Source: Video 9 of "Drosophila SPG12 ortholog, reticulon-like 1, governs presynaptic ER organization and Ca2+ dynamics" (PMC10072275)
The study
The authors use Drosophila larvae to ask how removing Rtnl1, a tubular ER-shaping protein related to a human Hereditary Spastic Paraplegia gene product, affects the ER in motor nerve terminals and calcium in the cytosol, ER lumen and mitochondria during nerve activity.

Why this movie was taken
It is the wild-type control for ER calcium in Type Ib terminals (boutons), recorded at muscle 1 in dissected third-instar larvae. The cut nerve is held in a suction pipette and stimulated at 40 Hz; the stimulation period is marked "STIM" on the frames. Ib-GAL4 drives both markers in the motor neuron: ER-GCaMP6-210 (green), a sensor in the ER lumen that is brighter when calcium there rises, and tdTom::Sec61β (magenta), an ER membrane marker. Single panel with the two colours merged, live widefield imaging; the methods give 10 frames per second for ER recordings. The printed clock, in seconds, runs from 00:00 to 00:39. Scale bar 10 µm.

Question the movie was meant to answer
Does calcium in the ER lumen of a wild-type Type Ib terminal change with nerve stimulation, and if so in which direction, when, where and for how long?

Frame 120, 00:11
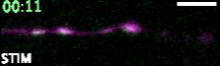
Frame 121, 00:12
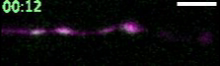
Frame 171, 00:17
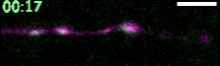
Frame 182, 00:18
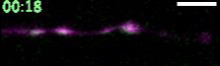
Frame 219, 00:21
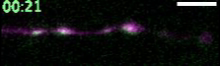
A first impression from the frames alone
Filling in two steps, with the smaller swellings giving back calcium while the largest bouton keeps filling. Frames, as measured in the notes: all three swellings rise to about 00:13; the two smaller ones partly fall by 00:16 while the largest climbs to 00:15 or 00:16; then all three rise from about 00:18 to 00:24. The second step begins some six seconds after firing stopped, too late for spike entry alone to explain easily. Inference: calcium may move along the lumen from small to large boutons; release or leak may briefly win in the small ones; the late step could be store-operated entry, return of calcium from mitochondria through the cytosol to SERCA, or recovery from a luminal pH change. The opposite directions in neighbouring boutons argue against a uniform lamp or focus change, though a tilt in focus is possible.

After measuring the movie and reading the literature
Small nerve swellings pause while largest keeps filling
In one fly larva's nerve ending, after a two-second burst of firing, the calcium-store signal in two small swellings rose, sagged for about three seconds and rose again while the one large swelling kept filling, but no matching second recording exists to show that this repeats.

The movie asks how calcium in the ER of a wild-type Ib terminal answers a two-second train. It rises and stays up, as the authors say. The first reader saw more: the two small swellings rise, sag and rise again while the largest bouton continues.

That pattern is in the pixels of this one terminal: 2 of 2 small swellings sag, 1 of 1 large bouton gains. Green in the smallest goes from 24 to 34 by 13 s, 28 at 16 s and 40 at 24 s; its neighbour 22, 29, 26, 35; the largest 14, 21, 24 (15 s), 22 and 27. The small ones lose 48% and 36% of their first gain. A difference map shows whole-bouton loss and gain without the edge pairs of sliding. Odd and even frames and several box sizes agree, and the ER membrane marker is flat to 0.3% in these boutons, which argues against focus, contraction and bleaching.

What speaks against it comes from the same tests. The background wavers with humps at 12-14 s and 24 s, just where the two steps are, and the traces correlate with it; much of it is clipped black. A clipping-aware correction leaves the smallest swelling's dip clear (-4.3 against at most 2.6 elsewhere) but the neighbour's marginal, and removes the largest bouton's own weak sag. The connecting neck shows no sag beyond noise.

None of 3 other ER recordings (WT Is, mutant Is, mutant Ib) shows a clear sag. There is no second WT Ib ER movie, so the matched repeat cannot be run. The paper plots a quick rise, a knee and a slow rise in its mean, its single traces are mostly monotonic, and it averages whole terminals. The nearest paper, with the same sensor, reports slow, less predictable ER responses and brief decreases in about 10% of nerves, but at the train itself. What is left as new is boutons of one terminal going opposite ways afterwards.

The trajectories are seen; the cause is untested. At slightly under even odds I favour a fast train-linked component that runs down in the small swellings before slow uptake dominates everywhere. Rivals are background error, a slow pH change of the kind measured in fly bouton cytosol (1.25 s down, 11 s back), hidden movement, and flow between boutons. Flow cannot be excluded on size, but no pulse crosses the neck and diffusion looks too slow (inference). Bouton size and position cannot be separated with three boutons. Per-bouton traces from the authors' raw recordings would settle whether this is a rule or one terminal's quirk.

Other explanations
1. Background or black-level fluctuation: about 20% as the main cause, near certain as a contributor. FOR: humps match both steps, traces correlate with it, B2 becomes marginal. AGAINST: B1 survives; B3 has the opposite sign under every correction tried; B1 climbs from 16 to 18 s while background keeps falling.
2. Luminal pH, about 15%. FOR: fly motor-bouton cytosol acidifies in trains (time constant 1.25 s) and recovers in 11 s, starting only as calcium recovers; acid should dim GCaMP (established knowledge). AGAINST: must be nearly absent from B3; luminal pH not measured.
3. Focus tilt, contraction or sliding, about 8%. FOR: no added glutamate is mentioned for presynaptic imaging, so contraction is likely; B1 green peakiness changes 3.70 to 3.89 across the dip. AGAINST: magenta intensity and peakiness flat, no edge pairs, centroid shifts mostly within about half a pixel. The two colours need not share exact depth.
4. Flow from small to large boutons, about 7%. Size does not exclude it: box area times change gives losses near 2,250 against gain 1,190 with coefficient 1, and 1,620 against 1,870 with coefficient 2 (my arithmetic). AGAINST: no pulse seen crossing the neck; diffusion over some 24 micrometres would need about 10 s at 20-30 square micrometres per second (inference); the earlier paper argues against propagation along the axon.
5. Chance or local slow noise, about 5%.
The source of the second rise (mitochondria, cytosol, store-operated entry) is untested under any of these.

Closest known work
Nearest: PMC7438849 (opened). Same: sensor, muscle 1 Ib neuron, slow ER response peaking 5 s or more after stimulation, 'somewhat less predictable'; about 10% of nerves show a sharp decrease just after stimulation, then return or slow rise; ER response mostly uncorrelated with cytosol. Left as new: a sag after a first rise, and boutons of one terminal going opposite ways; not in passages read.
PMC10072275 (opened): source, quick plus slow mean rise, no bouton analysis.
PMC4282566 (opened, passages): motor boutons acidify with stimulation, recover in 11 s; cytosolic calcium shifts vary along the terminal. Cytosol, not lumen.
PMC13317608 (opened, passages): ER shape sets luminal refill speed in human neurons; larger vesicles refill more slowly in simulation. Not boutons.
PMC4948842 (abstract only): mitochondria alter calcium clearance bouton by bouton.
De Juan-Sanz 2017, cited by these papers, did not appear in the searches and was not read.

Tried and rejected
Repeated frames: none. Background coefficient 0, 1, fitted and 2, and clipping-aware fit: sizes change; B1 and B2 fall in all; B3 rises in all fixed-window tests; B2 marginal in the clipping-aware one. Focus, bleaching and motion via magenta intensity, centroid, width, peakiness: no matching event. Box size, odd/even frames: robust. Same fall statistic elsewhere: V7, V8, V11 z 0.9-3.1 against later falls 1.4-3.5; V9 B1 5.9 and B2 4.6 against 2.7 and 2.4 later; V9 neck 2.4 against 2.6, no sag. Local background boxes were not scored separately. My first draft said B3 gains more than B1 and B2 lose; rechecked from a check, this depends on the background correction, so it is withdrawn.

